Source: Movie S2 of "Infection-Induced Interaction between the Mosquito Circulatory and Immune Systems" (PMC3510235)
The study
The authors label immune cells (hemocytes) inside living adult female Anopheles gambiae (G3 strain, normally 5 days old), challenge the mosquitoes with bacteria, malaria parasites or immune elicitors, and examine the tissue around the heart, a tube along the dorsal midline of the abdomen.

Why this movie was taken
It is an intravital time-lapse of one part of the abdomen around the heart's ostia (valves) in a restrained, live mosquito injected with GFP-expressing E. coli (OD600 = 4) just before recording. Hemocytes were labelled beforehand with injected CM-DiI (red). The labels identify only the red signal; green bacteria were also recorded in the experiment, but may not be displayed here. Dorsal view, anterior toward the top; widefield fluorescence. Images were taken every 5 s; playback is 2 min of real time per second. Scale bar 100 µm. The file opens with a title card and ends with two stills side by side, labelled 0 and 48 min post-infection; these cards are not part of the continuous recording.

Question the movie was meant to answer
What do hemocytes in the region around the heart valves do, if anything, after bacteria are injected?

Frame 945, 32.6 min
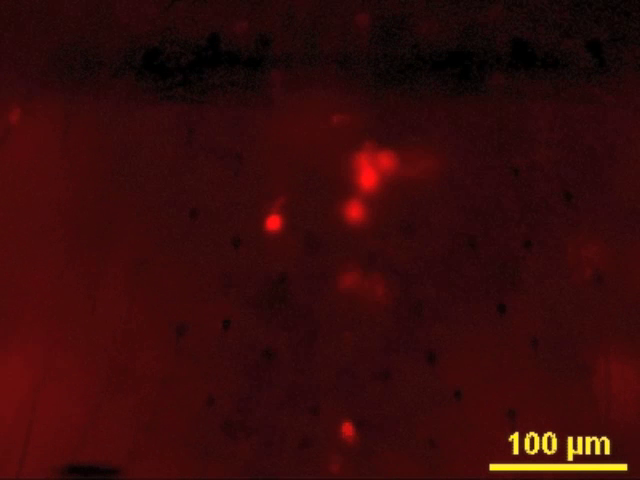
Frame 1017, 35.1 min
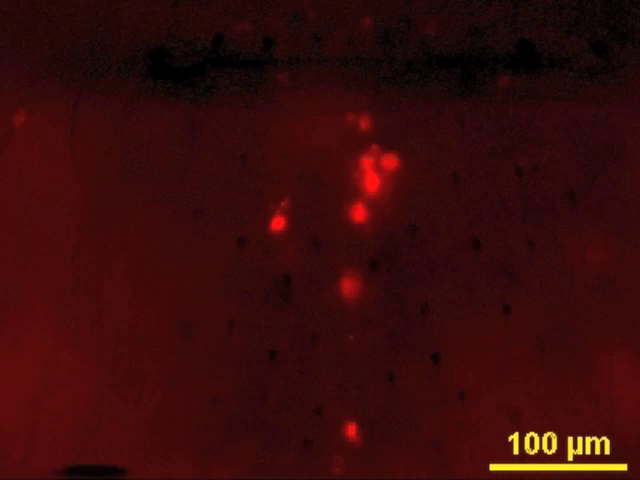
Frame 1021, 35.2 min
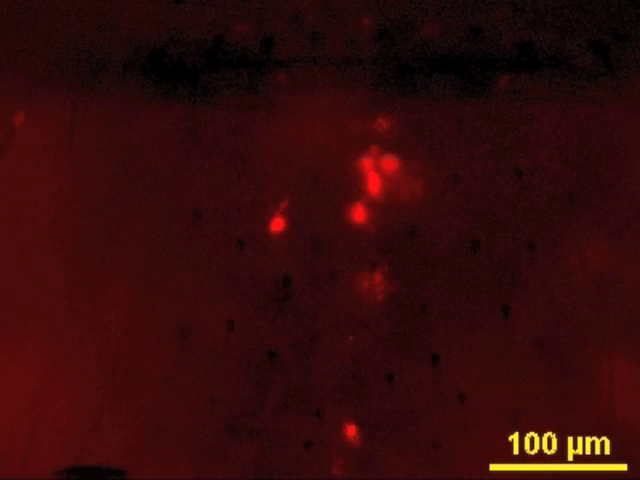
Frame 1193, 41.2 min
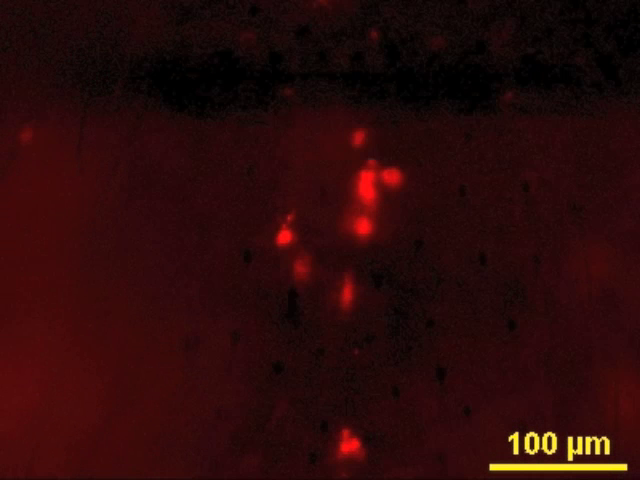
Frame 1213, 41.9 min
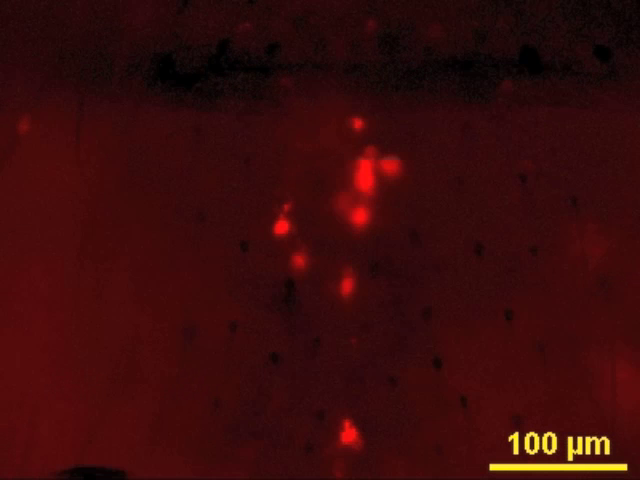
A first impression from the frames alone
Two recruits linger as deep, blurred lateral patches and then move inward to the heart. Frames: the first newcomer is preceded by a patch lateral to the cluster (30.1 and 31.5 min), and a compact midline spot follows (32.9 min). On the other side, a very broad haze is already faintly present at 43.9 min, earlier than the notes recorded, tightens by 45.2 min, and is a granular object near the midline at 46.6 min. Both go from blurred and lateral to sharper and medial. Inference: a pause followed by an inward and probably upward run suggests a fixed route from deeper tissue. Established anatomy: alary muscles fan from the lateral body wall to the heart, so cells might crawl or be dragged along them. This would differ from simple capture out of flowing hemolymph.

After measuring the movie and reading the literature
Two immune cells wait beside heart, then step in
In one infected mosquito, two of the six immune cells the authors tracked hovered as blurred spots beside the heart for minutes and then moved about 60 µm inward within two minutes, which the source paper already plots and explains as cells catching on heart muscle and gliding to the valves.

Two limits come first. The alary-muscle route and the role of the heartbeat cannot be tested in this movie, which has no muscle label, depth series or heart trace. And a clear wait followed by a step is seen in only 2 of the 6 recruits that the paper tracks, in one animal.

For those two, the observation is real. After aligning on the cuticle, the right recruit is a dim patch beside the resident cluster from about 13.8 to 18.6 min with almost no net progress. It shifts inward between 18.8 and 20.6 min and settles as a bright compact cell, although it is lost in three sampled frames on the way. The left recruit is a smooth still disc from 44.2 to 46.2 min, then moves 47 µm in 12 s and sharpens. The minutes printed on the frames include title cards and about halve the true durations.

'Blurred means deep' is supported for the left disc, which sharpens without a systematic loss of signal. It is not enough for the right recruit, which still flips between compact-medial and smeared-lateral after settling, in step with a newcomer on the opposite side (rho -0.85). While it waits, it moves with the resident cluster (rho 0.78, n=25; circular-shift maximum 0.40) and against the solitary cell; the distant lower resident shows no clear relation. I infer that it was already on tissue moving with the heart. The left disc hardly moves, so this inference does not extend to it.

The other recruits differ. Cell 1 waits and creeps in; cell 4 crosses in about a minute without waiting; cell 3's approach is not resolved; cell 6 appears suddenly.

The source paper already plots these events. Figure 5E shows the two tracks as cells 2 and 5, and Figure 5G their speeds. The text proposes binding to alary muscle and gliding, distinct from simple capture. The finding is a good reading of the movie, not a new one.

One modest addition is left. In both settled newcomers measured, apparent speed is ~0.8 µm/s at 12 s sampling with almost no net drift, and falls about in inverse proportion to the interval. As the paper uses path length over time, its 1.2 µm/s may contain much swing. I could not test this on the authors' tracks or at 5 s, and smeared images may exaggerate it. Fast heartbeat-gated imaging with labelled muscle, or a stopped heart, would decide it.

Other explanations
1. Active crawling alone, ~0.1. For: inward direction. Against: cell 5 moves ~4 µm/s, faster than ordinary cell crawling (established knowledge), and there is little progress between steps. Crawling is not excluded for cell 1, which creeps.
2. Release, drift in flow and recapture for the step itself, ~0.3 (compatible with the best explanation). For: abrupt step; lateral-to-ostium flow drawn in Fig 1B. Against: the 12 s average is ~50 times or more below the 200-1,000 µm/s quoted for periostial flow, though it is only a lower bound on step speed.
3. Patch and midline cell are different objects, ~0.12. For: right patch undetected at frames 925, 931, 934. Against: the patch disappears as the spot appears; left object is followed frame to frame through its step.
4. Autofluorescent tissue moving through focus, ~0.03. Against: ends as lasting dye-bright cells while cuticle landmarks stay registered.
5. Pure heart-motion smear, ~0.1. For: settled newcomers flip in the same way. Against: 55-65 µm net displacement exceeds the ~19 µm flip, and the left disc is nearly still while blurred.

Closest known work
Nearest: PMC3510235 (opened; source). Same cells and tracks, same alary-muscle binding and glide. Left as new: only the separation of swing from net movement, and the doubt this raises about the 1.2 µm/s figure.
PMC6121077 (opened; Sigle & Hillyer 2018): hemocytes attach to and detach from heart openings; cites 2016 work (not opened) for the same at periostial regions. No wait-and-step analysis in passages read.
PMC3660217 (opened, passages only): infection raises periostial hemocyte numbers; counts and maps, no tracks in passages read.
PMC7688319 (opened, word search only, no match): aggregation on the heart across insects.
PMC13542457 (abstract only): Pericardin and Lonely heart are necessary for Anopheles hemocyte migration to the heart.

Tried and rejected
Body drift or misregistration: rejected; solitary and lower residents stay within ~0.4-1.0 µm SD in x and cells on opposite sides move in opposite directions. Shared slow trend as the cause of the correlations: rejected by detrending and circular shifts. Box-edge effect on the patch centroid: a larger box gives the same result (0.76). Global focus as cause of flips: weak (rho -0.21). Slow heart-direction reversal as the rhythm: lag-1 autocorrelation at 12 s is 0.02, no support but not excluded. Wide-box centroid of the left patch was contaminated; the largest-object tracker used instead switched objects or failed at frames 1342 and 1351-1357, which were ignored. Texture difference (0.043 versus ~0.06) is suggestive only. My earlier statement that a third cell 'does the same' is withdrawn: cell 4 goes from lateral to medial but does not wait. Movie S1 is not a usable control.

